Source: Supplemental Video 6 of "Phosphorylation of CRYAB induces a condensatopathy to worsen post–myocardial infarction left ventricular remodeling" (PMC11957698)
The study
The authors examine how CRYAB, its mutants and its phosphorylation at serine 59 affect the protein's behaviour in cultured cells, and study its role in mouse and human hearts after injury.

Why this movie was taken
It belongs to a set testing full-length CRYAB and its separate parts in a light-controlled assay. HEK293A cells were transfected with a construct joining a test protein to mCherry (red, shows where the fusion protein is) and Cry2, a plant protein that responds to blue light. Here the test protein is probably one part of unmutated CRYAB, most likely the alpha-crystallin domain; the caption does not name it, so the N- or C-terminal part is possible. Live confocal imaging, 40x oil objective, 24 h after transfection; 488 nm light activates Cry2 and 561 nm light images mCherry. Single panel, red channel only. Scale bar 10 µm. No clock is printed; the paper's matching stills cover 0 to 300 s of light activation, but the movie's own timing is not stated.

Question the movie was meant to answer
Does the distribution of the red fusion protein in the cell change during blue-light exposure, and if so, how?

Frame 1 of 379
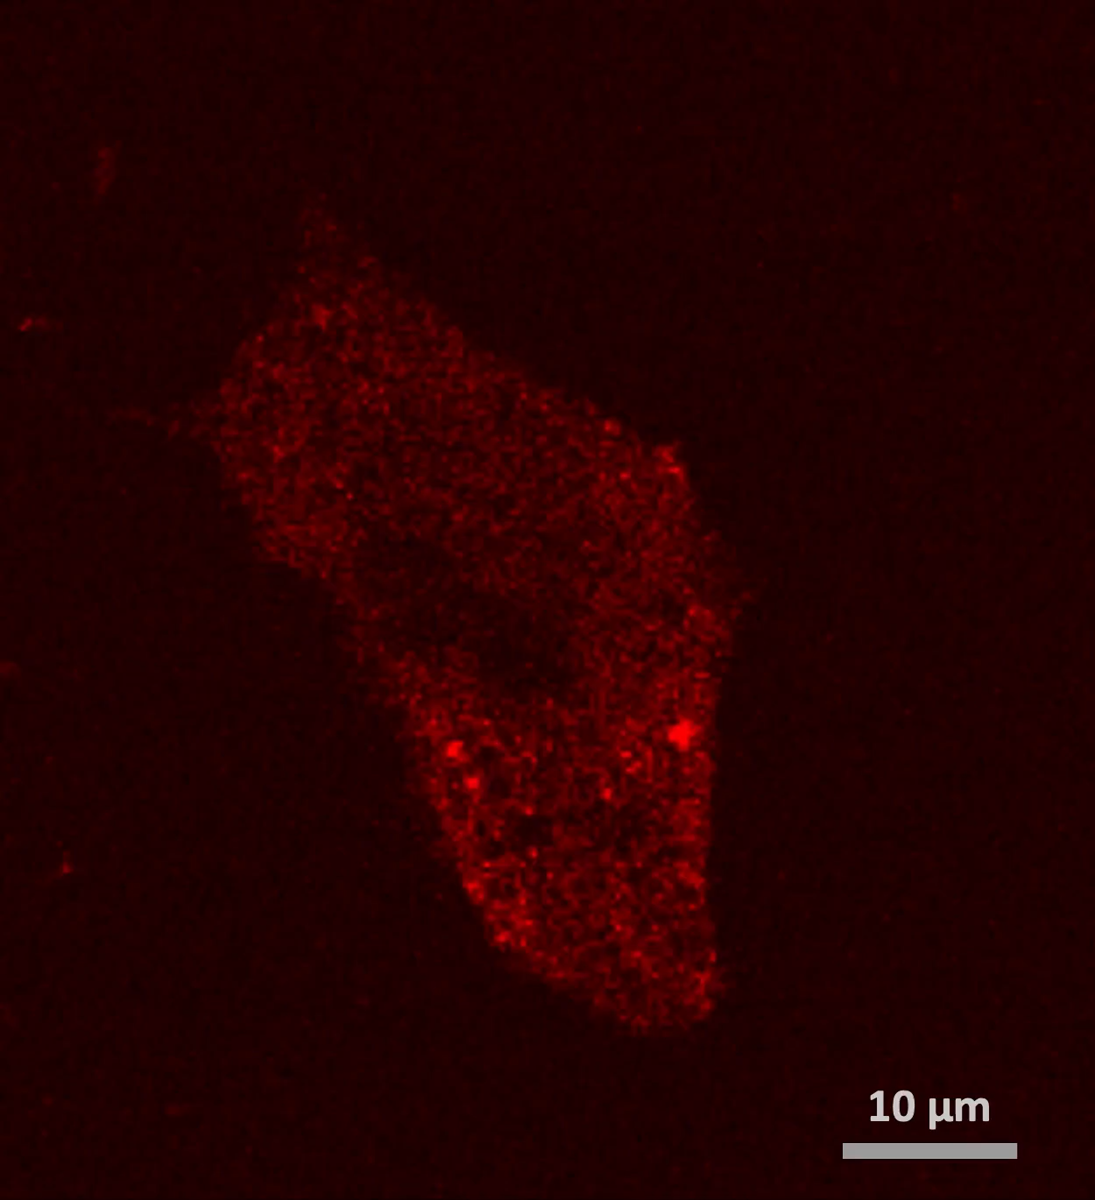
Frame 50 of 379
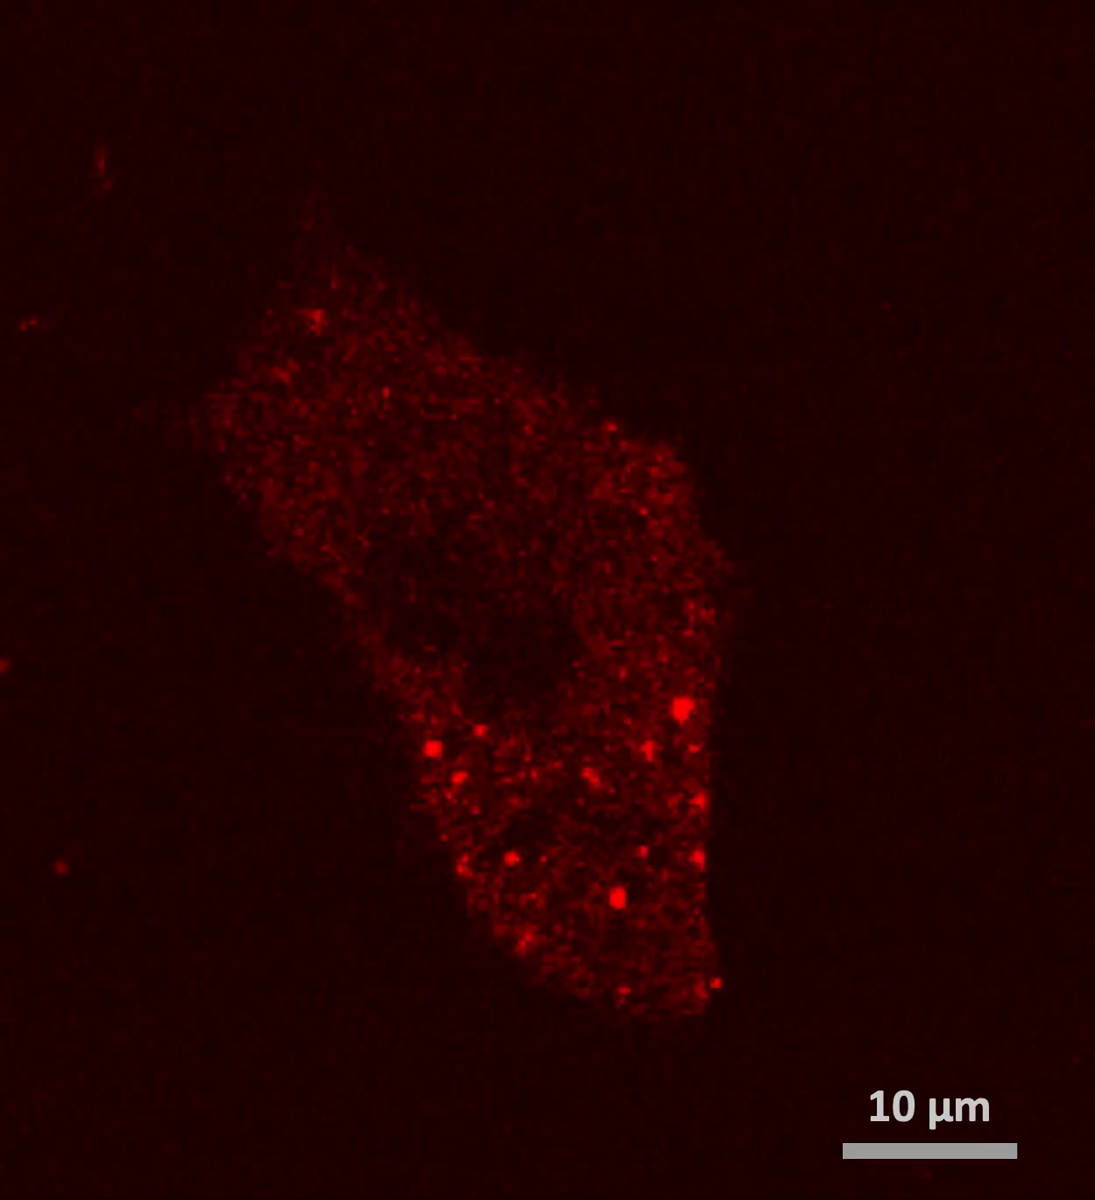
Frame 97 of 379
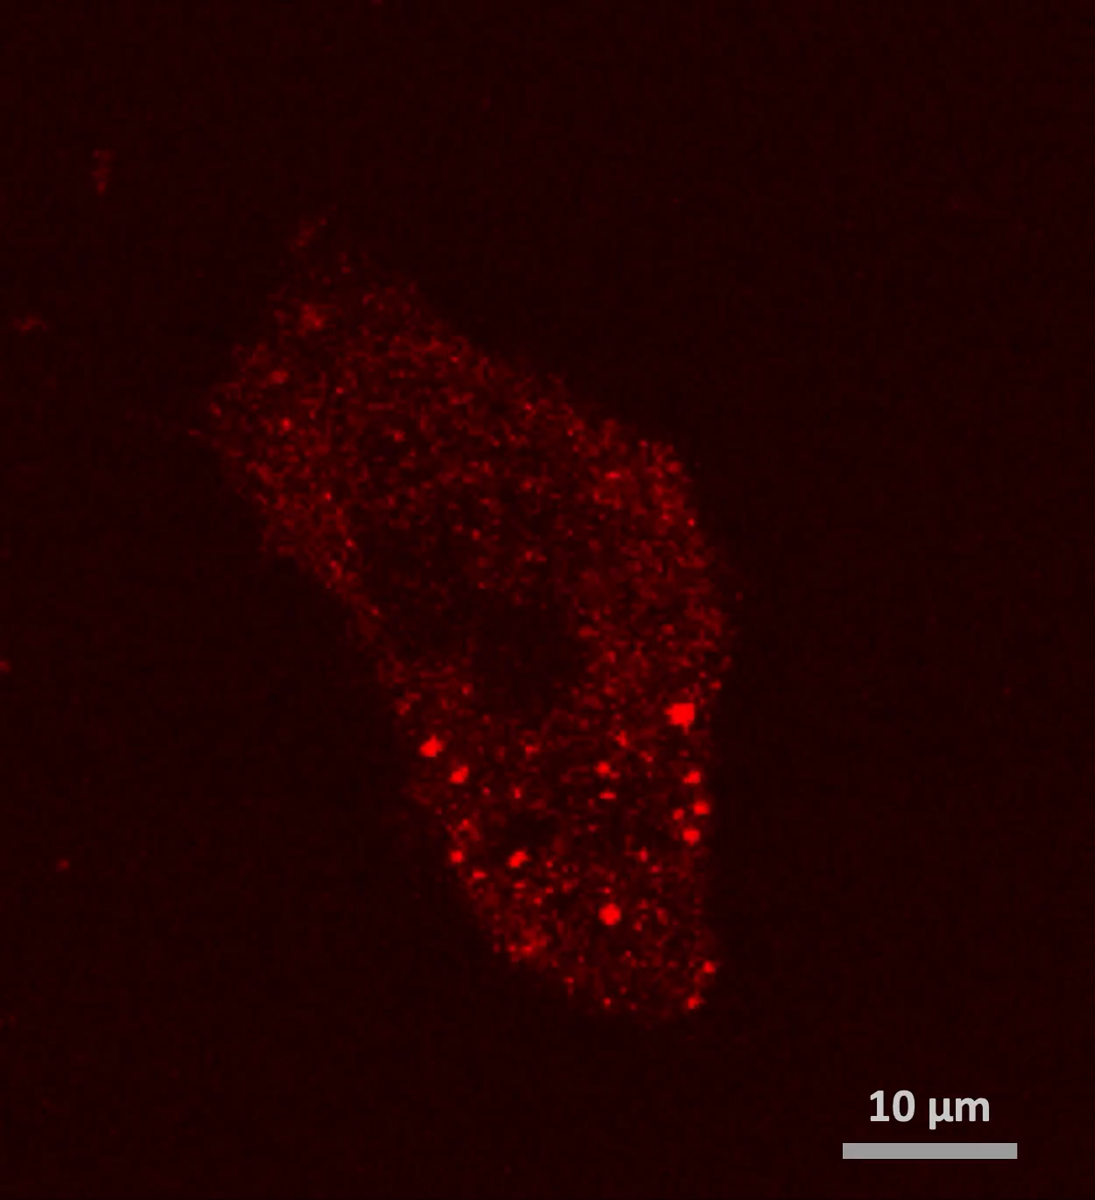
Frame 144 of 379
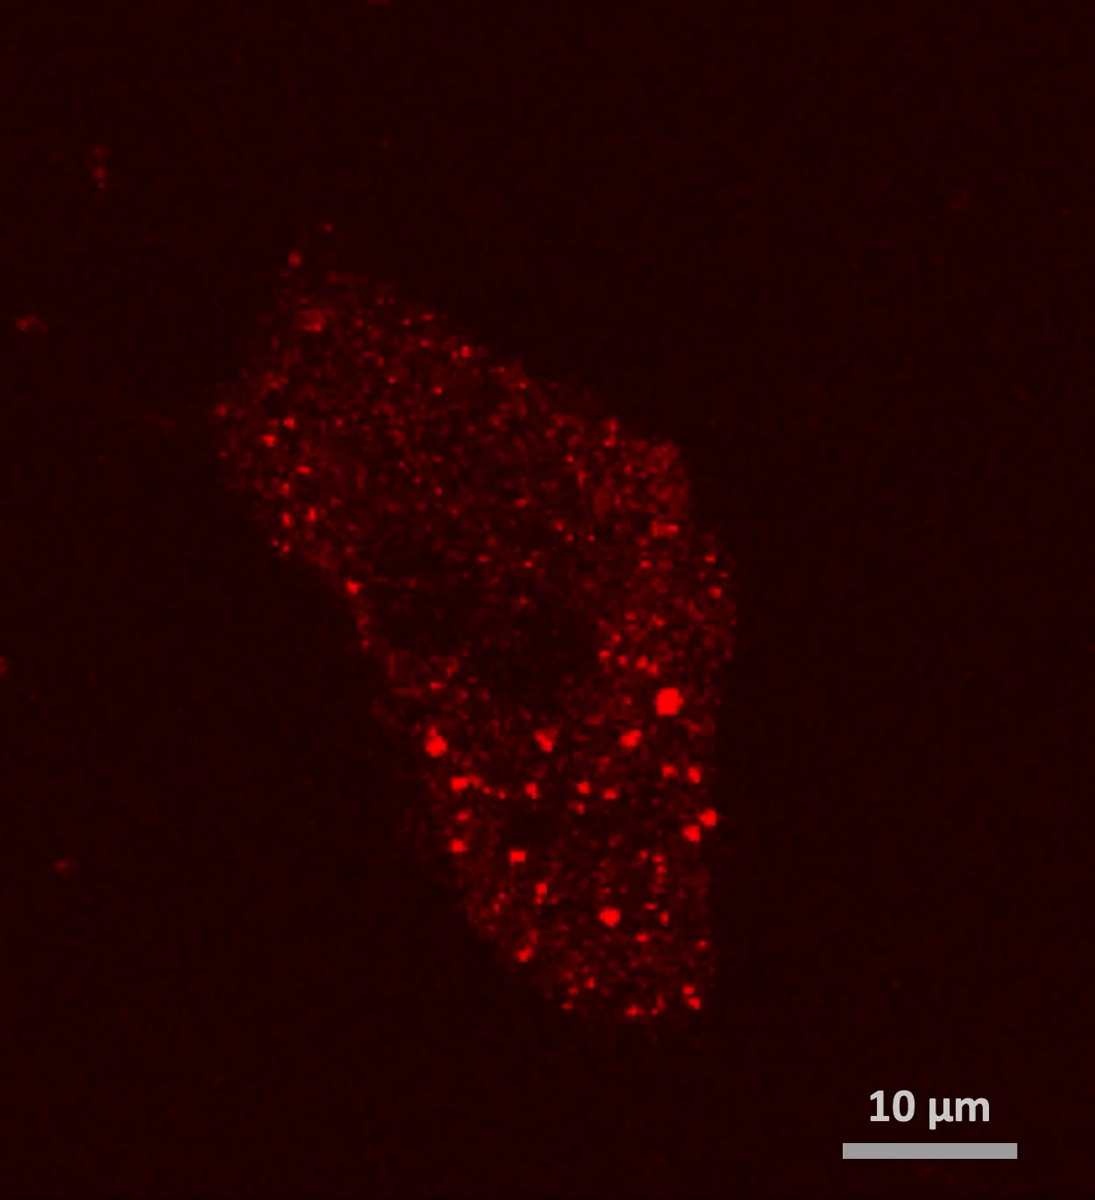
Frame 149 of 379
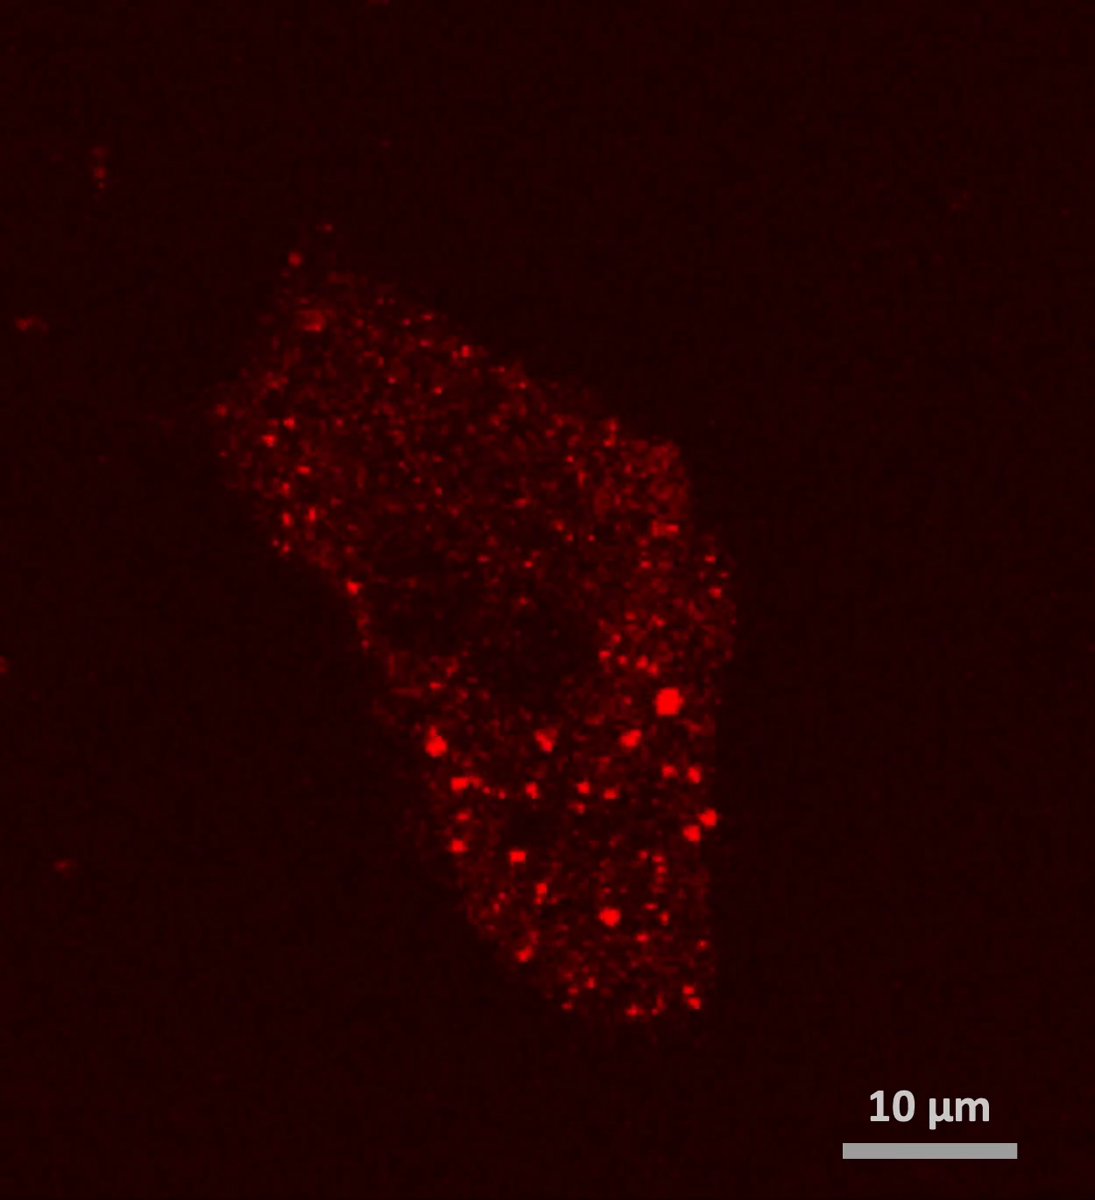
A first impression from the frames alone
A protein-rich patch resists conversion and keeps a net-like haze. Seen: the patch is as rich in fusion protein as, or richer than, its surroundings from the start. While neighbouring cytoplasm darkens and forms compact foci, it stays hazy, with a reticulate texture clearest around frames 214–231 and 310–321. It briefly shows distinct puncta near 263–268, then returns to haze. It stays in one place throughout. A local shortage of protein would not explain this. Inference: the fusion may be held on a scaffold such as dense ER, Golgi, a filament mesh or ruffled membrane. CRYAB is known to bind intermediate filaments, so client binding could compete with condensation. A thicker region or a mesh of clusters below the resolution limit is also possible.

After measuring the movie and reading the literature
A fixed glowing patch outlasts droplet formation
In the one cell filmed, most of a light-clustered heart chaperone fragment gathers into bright dots, but one 4–5 micrometre patch at the cell edge keeps a textured haze, as if some of the red signal there were already held in place.

This is 1 patch in 1 cell, with no clear repeat in 5 other movies. What the patch is made of, whether its signal moves, and how thick it is could not be tested: one red channel, one plane, no bleaching there.

The cell expresses the alpha-crystallin domain of CRYAB; Supplementary Fig. S5 shows the same cell with that label. Blue light drives the red fusion from a spread state into foci. The first reader noticed a shoulder patch that stays hazy.

The haze is real. After removing repeated frames, the patch keeps 81% of its median signal away from the edge; brightness-matched tiles elsewhere keep a median 53%. It ends smoother than any of 1493 overlapping tiles elsewhere, and its fine pattern persists (0.62 against 0.08 in matched tiles). None of the tiles equals it on retention and texture together. Singly, though, 14.7% of matched tiles keep as much signal and 6.7% as much texture. Local shortage of protein is not the cause, since the patch starts bright.

The meaning changes under measurement. A fixed textured layer added to ordinary, converting cytoplasm reproduces retention, smoothness and texture (simulated 0.85, 0.54, 0.59; patch 0.81, 0.52, 0.54). Scaling, as simple thickness would give, leaves too much contrast (1.03). The layer was taken from the patch's own first images, so the texture match is partly built in. 'Resists conversion' is then mostly an unchanging pool.

Several results pull the other way. The excess over the surroundings drifts (20.6, up to 25.8, then 18.5); patch follows ring with slope 0.72, not 1; and the ratio of means is nearly constant until late, as scaling predicts. The patch loses slightly more total signal than the model. Strong foci are scarce, at the 8th percentile, though weaker ones are ordinary. So the structure may also keep large droplets out; that is thin evidence.

Bound fusion on a scaffold, a mesh of clusters formed before light, a textured fold, or an unrelated fluorescent body all remain. Competition by client binding, the first reader's idea, is not shown.

Other movies help little. In the N-terminus cell, 3 of 11 bright sites keep texture; the C-terminus cell has none above 0.42. Videos 1–3 keep haze throughout. Video 1 behaves as Cry2 alone and Video 2 as FUS, inferred from behaviour.

The paper counts, sizes and bleaches condensates; Figs. 2, 3, 7, S5 and S10 do not mark unconverted regions. The nearest opened paper has a Cry2 fusion on focal adhesions (PMC13652709). What is left as new is a single, unexplained instance. Bleaching the haze, with actin, vimentin and a free volume marker, would decide it.

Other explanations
Shares overlap.
1. Thickness or ruffle (about 12%). For: edge position; near-constant ratio of means. Against: scaling leaves CV near 1.0; blurred overlay gives CV 0.71 (5–95%: 0.53–0.84) and texture 0.07, so it fits smoothness at its limit but not texture. A stable fold with its own texture is not excluded; no volume marker.
2. Mesh of immobile clusters or aggregate formed before light (about 15%; a form of the fixed pool). For: static fine texture, other foci present at frame 1. Against: no growth into compact foci. Below resolution, so not separable.
3. Red signal not from the fusion: autofluorescent body or overlying debris (about 8%). For: additive behaviour; static debris outside the cell. Against: outline follows the cell shoulder. No untransfected cell to test it.
4. Client binding that actively competes with condensation, as the first reader proposed (about 10%). For: scarce strong foci; HSPB5 binds filaments (PMC13287201). Against: absolute loss equals or exceeds the ring's; weaker foci form at ordinary numbers.
5. Repeats, saturation, compression or drift (below 3%). Repeats removed; pixels at or above 250 at most about 0.06%; upper-row cell edge steady to a few px; background texture correlation near 0.

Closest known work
Nearest opened: PMC13652709, a Cry2-mCherry-profilin fusion on focal adhesions or in puncta. Same: a Cry2 fusion on a fixed structure as against puncta. Differs: other protein; light recruits it to the structure rather than leaving it there.
PMC10541124: synthetic droplets; crowding and actomyosin control droplet growth; cytoplasm is uneven. Differs: no fixed patch; suggests cortical actin dynamics could help condensation.
PMC13287201: review; HSPB5 interacts with actin and intermediate filaments. A possible scaffold only.
PMC13604679: optoDroplets in HEK293 cells; no spatial patch in passages found.
PMC7779554: title and abstract only.
Left as new: one instance, in one ACD cell, of a textured hazy region that outlasts light-driven clustering. No paper found describes it; the search was limited.

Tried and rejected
Late haze alone: a zone near the largest focus (y 670–690, x 570–630) has a larger late excess, but CV about 1.0 and rising excess, so foci accumulate there.
Texture persistence alone: windows with a fixed dark hole near (840, 465) score up to 0.75, with retention 0.56.
Thickness as pure scaling: simulated, fails on CV.
Complete lack of foci in the patch: rejected.
Patch movement by thresholded centroid: misled by foci joining the mask, not used.
A check's matched tiles may overlap the patch; redone without overlap. In a check only 18 matched tiles gave retention 0.40–1.15, so retention alone is not exceptional.

